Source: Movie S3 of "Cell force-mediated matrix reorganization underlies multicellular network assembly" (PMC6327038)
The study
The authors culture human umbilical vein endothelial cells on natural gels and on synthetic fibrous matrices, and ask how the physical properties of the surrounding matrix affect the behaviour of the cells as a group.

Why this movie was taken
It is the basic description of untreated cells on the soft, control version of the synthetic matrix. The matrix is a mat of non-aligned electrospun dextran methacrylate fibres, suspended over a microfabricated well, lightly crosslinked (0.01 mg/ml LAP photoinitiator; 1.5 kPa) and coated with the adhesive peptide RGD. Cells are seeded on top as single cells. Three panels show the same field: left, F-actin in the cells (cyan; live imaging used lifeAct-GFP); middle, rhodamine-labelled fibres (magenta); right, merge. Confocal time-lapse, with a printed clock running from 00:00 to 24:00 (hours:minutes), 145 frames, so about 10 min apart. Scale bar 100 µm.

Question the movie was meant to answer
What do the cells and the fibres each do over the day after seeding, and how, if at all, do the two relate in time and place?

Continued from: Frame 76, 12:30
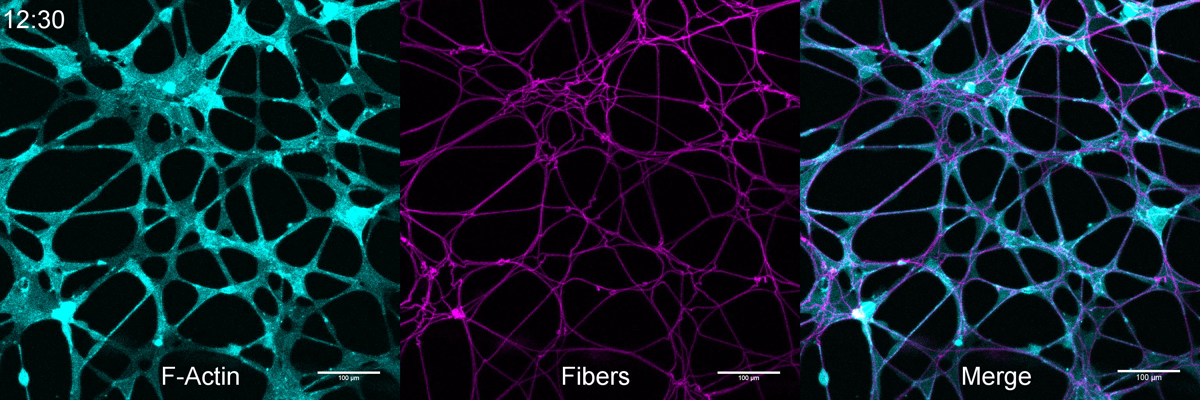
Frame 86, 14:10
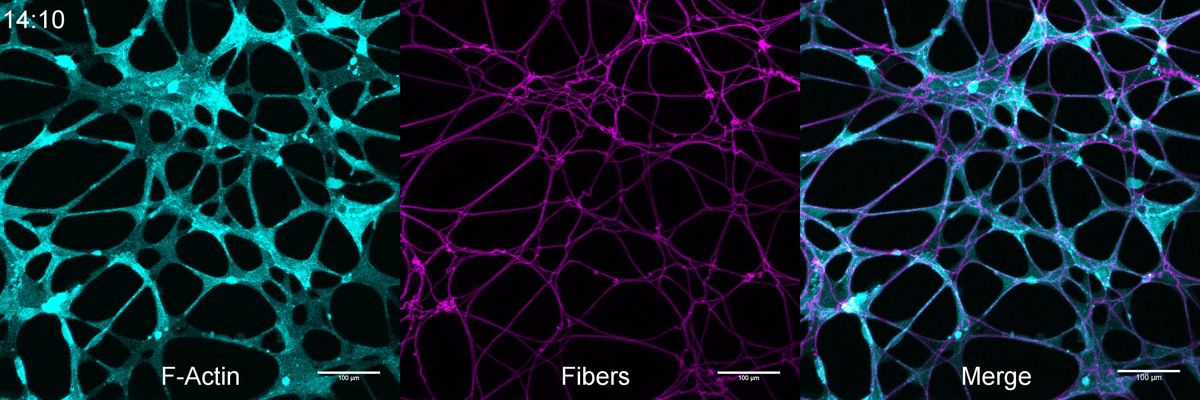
The endothelial cells divide within a network whose main strands hold, while the matrix keeps the tracks they vacate. Just above the right-hand star-shaped cell, a spread cell rounds into a smooth sphere about 20 µm wide by 13:20, leaving fibres beside it nearly bare of actin. It stays round through 13:50, splits into lobed bodies about 35 µm across at 14:00, and by 14:10 lies stretched along the fibres there. At the lower-left edge, a cell on a single fibre does the same: round from 12:50, two bodies in line with the fibre at 13:20, one elongated pair by 13:40. Both fit mitosis, with the daughters re-spreading along fibres; in other cells daughters re-occupy the mother's footprint along retraction fibres (PMC7614879).

At the lower left, the node beneath the compact star begins to loosen from about 13:10, while the star itself is still only about 40 µm wide at 14:10. The matrix thus slackens before the cell visibly widens, so neighbours pulling the fibres apart, or easing traction without a change of shape, could be the cause.

In the rebuilt upper-right gap, actin still covers the horizontal fibre and the diagonal strand at 14:10, so this bridge has now lasted two hours.

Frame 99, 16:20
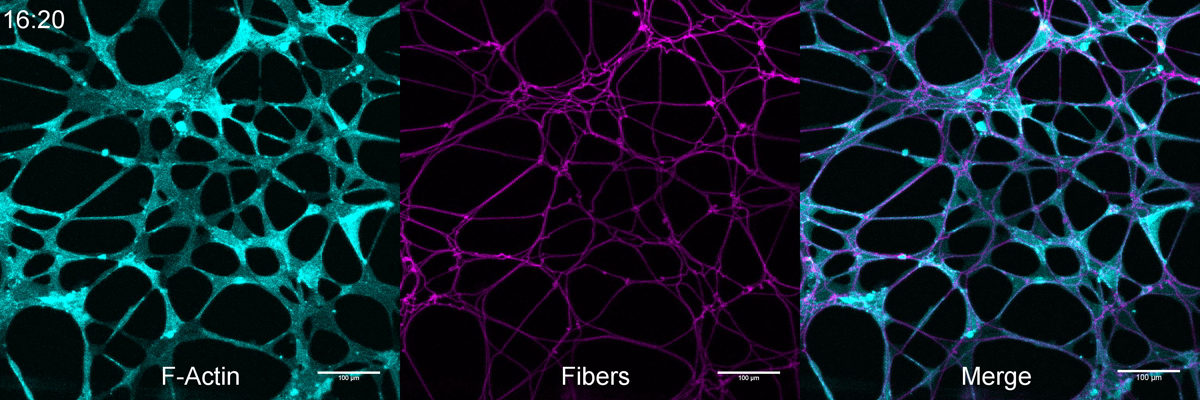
The endothelial cells again rework the upper-right gap along the fibres spanning it. The diagonal bridge from the upper-centre patch gains a body midway between about 14:50 and 15:20 and by 16:20 is a three-armed cell; the fibres beneath it kink around 14:50 and straighten again by 15:50. The spread cell at the crossing of the horizontal and vertical fibres withdraws its arms and is a sphere by 15:50–16:00, which bares the left half of the horizontal fibre. By 16:10–16:20 it has spread back along that fibre toward the patch. Meanwhile a cell on the opposite rim brightens along the right half and by 16:00 sends a thin process obliquely across the gap. The fibre remains through this, so it can guide the return. Mitosis would fit the brief rounding, but I see no split.

At the patch's lower edge, one cell brightens by 14:50, rounds by 15:40 and is still round at 16:20, with actin dots along nearby fibres. These probably mark retraction fibres or adhesive remnants. Mitosis is possible, but detachment or death is not excluded, since it has not re-spread.

At the lower left, the star widens into an arch about 70 µm across by 15:30 and the fibre node opens into a looser mesh, consistent with release of local traction. The main strands hold throughout.

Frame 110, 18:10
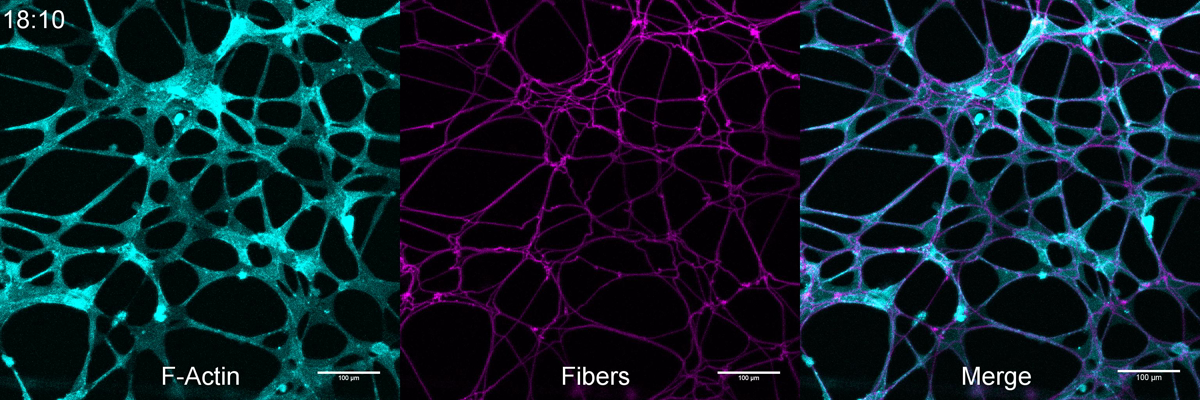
The endothelial cells complete the bridge that stood half-built at 16:20. In the upper-right gap, the thin oblique process breaks between 16:20 and 16:40, leaving a stub on the far strand. Meanwhile actin links the horizontal fibre to the diagonal bridge below along the crossing fibre, and by 17:30 the horizontal span reaches the upper-centre patch. These links persist without a new fibre knot, so cells again seem to use existing tracks, while weak links are lost quickly.

On the right, the actin-bright star-shaped cell thins into a long crescent by 17:20, collapses within ten minutes, and is a compact oval by 18:10. Release of a stretched anchor would explain so abrupt a recoil; mitotic rounding is possible. At the lower left, a spindle in the large gap also shortens to a small body by 17:50.

Below the patch, the rounded cell still has not re-spread after more than two hours and looks irregular, making mitosis less likely than death or failed adhesion. The main strands and looped fibres under the patch persist.

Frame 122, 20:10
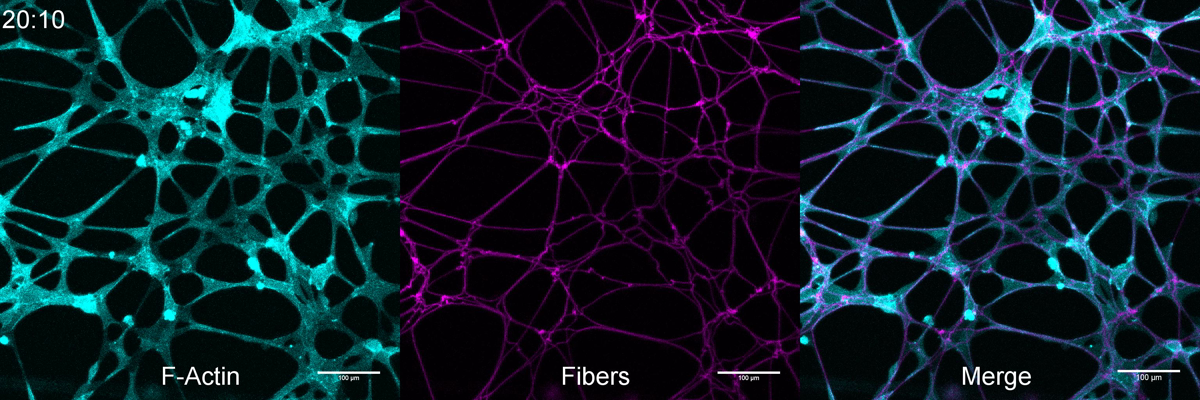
The endothelial cells keep tearing and re-forming small parts of the network while its main strands hold. In the upper-centre patch, a hole opens beside the actin-bright mass by 18:30 and slowly widens, with a bright cell body left along its edge. The mass compacts only later, by 19:30–19:50, with fibres bunching beneath it, then loosens by 20:10. Loss of the bright cell's adhesion may therefore have started the tear, with contraction of the mass widening it.

On the right, the compact oval re-spreads into a broad star between 18:50 and 19:10. It stayed irregular for more than an hour and never became spherical or split, so release of an anchor followed by recovery fits better than mitosis.

In the lower centre, a cell narrows between two strands by 19:30, then draws down toward the lower one and rounds by 20:10, while a small opening above fills with a thin sheet. The rounded cell below the patch becomes scattered bright pieces, supporting death. At the left edge, fibres stay gathered in loops under actin-bright cells, so local traction persists late.

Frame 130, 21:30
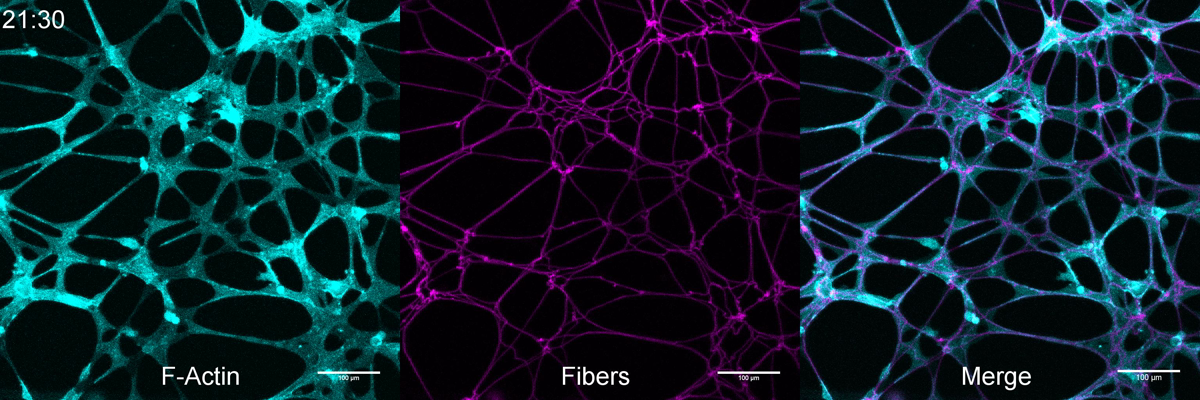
The endothelial cells continue short cycles of contraction and re-spreading while the main strands hold. In the upper-centre patch, the actin-bright mass that had loosened by 20:10 compacts again, abruptly, between 20:30 and 20:40, and the hole beside it widens, crossed only by thin threads and a dim film. This repeat at the same edge favours contraction pulling the sheet apart, although the mass could also be recoiling from a failed attachment. Fibres still span the torn region, leaving possible tracks for repair.

In the lower centre, the cell that had drawn down toward the lower strand rounds more fully by 20:50, then bulges raggedly into the gap by 21:10–21:20 and dims by 21:30. This could be a failed attempt to re-spread or the blebbing of a dying cell; the images do not decide. A nearby star-shaped cell compacts by 20:50 and broadens by 21:20. Thin sheet above them develops small holes, so some recent filling was temporary.

At the lower left, the bright wedge stretches into a long arch while left-edge fibres stay gathered in dense loops. Traction there is probably being redistributed rather than lost.

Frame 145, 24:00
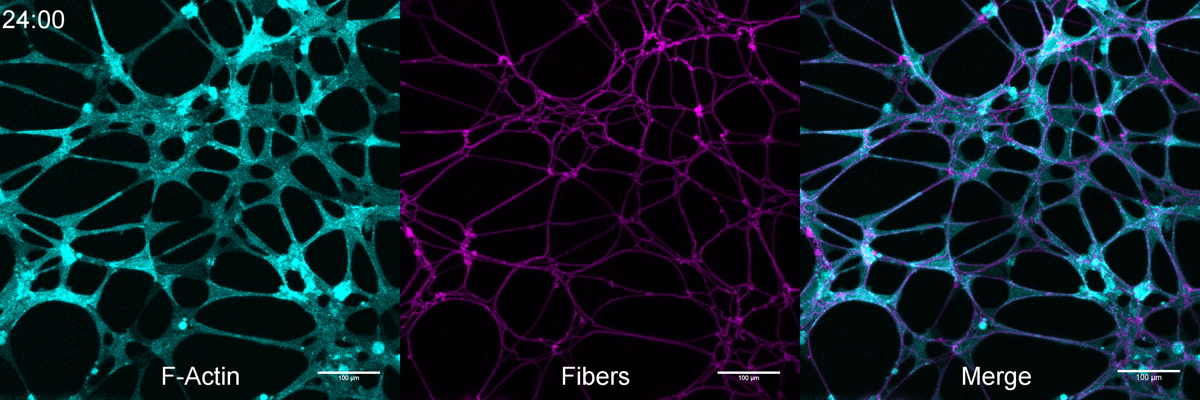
The endothelial cells end the day with the torn upper-centre patch still open, although the contraction beside it eases. The actin-bright mass stays compact through 23:10, then by 23:40 flattens into a broad sheet. The tear does not close: part of it clears to an open hole by 22:30, and a second hole opens beside it by 23:10–23:40, with a strip of actin between them. Fibres still cross beneath, so relaxation and a track are not enough for repair within this time.

In the lower centre, the ragged cell fades and is gone by about 22:40, probably lost. Between 22:20 and 22:40 a nearby gap loses its actin threads and becomes smooth-rimmed, as expected when tension clears weak links. Toward the upper right, a gap enlarges by 22:20; the cell on its rim later compacts over a fibre node that looks denser by 24:00, so local gathering continues.

Over the day, fibre deformation began with spreading, before an extended network, and then cycled locally with contraction as cells joined along fibres. This supports mutual guidance between cells and matrix, though timing alone cannot prove that recruitment drives assembly.

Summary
Endothelial cells build a multicellular network by spreading along adhesive fibres and pulling on them, so each reshapes the other. At 00:00 the cells are mostly round and scattered on straight fibres. By 00:20 many are spindles or stars and fibres beneath them kink, probably through integrin-linked actomyosin traction. Fibre motion is largest in the first 40 minutes, at 5–11 µm per ten minutes, and settles to about 2 µm by 04:00. Contacts multiply from 00:40, and by 02:20 a continuous network surrounds open gaps while many fibres have bent into matching arcs.

The network then turns over more than it grows. Fibres bunch under the upper-centre patch until about 06:00, straighten by 08:30–09:30 and loop again by 12:30. At the lower left, a fibre node tightens and opens twice. Cells withdraw from weak bridges (05:20–07:10) but the fibres remain, and the gaps are rebuilt along them (11:30–12:30, 16:10–18:10). The upper-centre patch tears after 18:10 and is still open at 24:00. Strands last for hours, probably because they carry tension between several anchors, but few keep their place all day: the layout at 24:00 barely matches that at 02:20.

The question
The movie answers this partly. It clearly shows that cells spread, join and keep rearranging, while fibres bend, gather and sometimes reopen, mostly under or beside cells. Compare 00:00 with 02:20 for the largest change. The order is visible too: kinks at 00:10–00:20 accompany spreading and precede the extended network, whereas gathering under the upper-centre patch builds together with crowding from about 02:00 to 06:00. Later links can form along existing fibres without lasting new gathering (12:00, 17:30). Fibre recruitment and assembly are therefore coupled in space and overlap in time. On the study's stiff mat (Movie S5) fibres move less than 1 µm between frames about eight minutes apart while cells spread into a sheet, so these deformations need a soft mat. In other work on such fibres, displacement also rose with cell spreading and was negligible on stiff mats (PMC10797481). Whether recruitment causes assembly remains open, since no movie here blocks traction.

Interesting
First, lower-left cells compact by 07:50 and 11:40 and widen again by about 09:00 and 15:30. The node loosens with the cells the first time, but from about 13:10, before they widen, the second time. This could be a recurring contraction cycle set by Rho–myosin activity or a tug-of-war with neighbours. I am confident of the repeats, but two do not establish a rhythm. A RhoA or myosin reporter, plus local laser cutting of strands, would separate these.

Second, fibres outlast the cells on them. A gap fibre stays in place as its actin withdraws (05:20–06:00), a kinked junction keeps its shape nearly bare of actin (11:20), and cells recolonise bare fibres (12:00, 16:10). Confidence is high that the tracks persist, and moderate that they store earlier pulling, because distant tension could hold the kink. Removing cells or relaxing myosin would show which bends remain.

Third, cells round to about 20 µm, split into two bodies and re-spread along fibres within the network (06:20, 08:10, 09:50, 13:20, 14:00). They probably divide without breaking the strands around them. In HeLa cells, mitosis weakens matrix adhesion but strengthens adhesion to neighbours (PMC10104879), which could help here. Confidence is good for division, lower for intact contacts. A histone label with a junction reporter would test both.

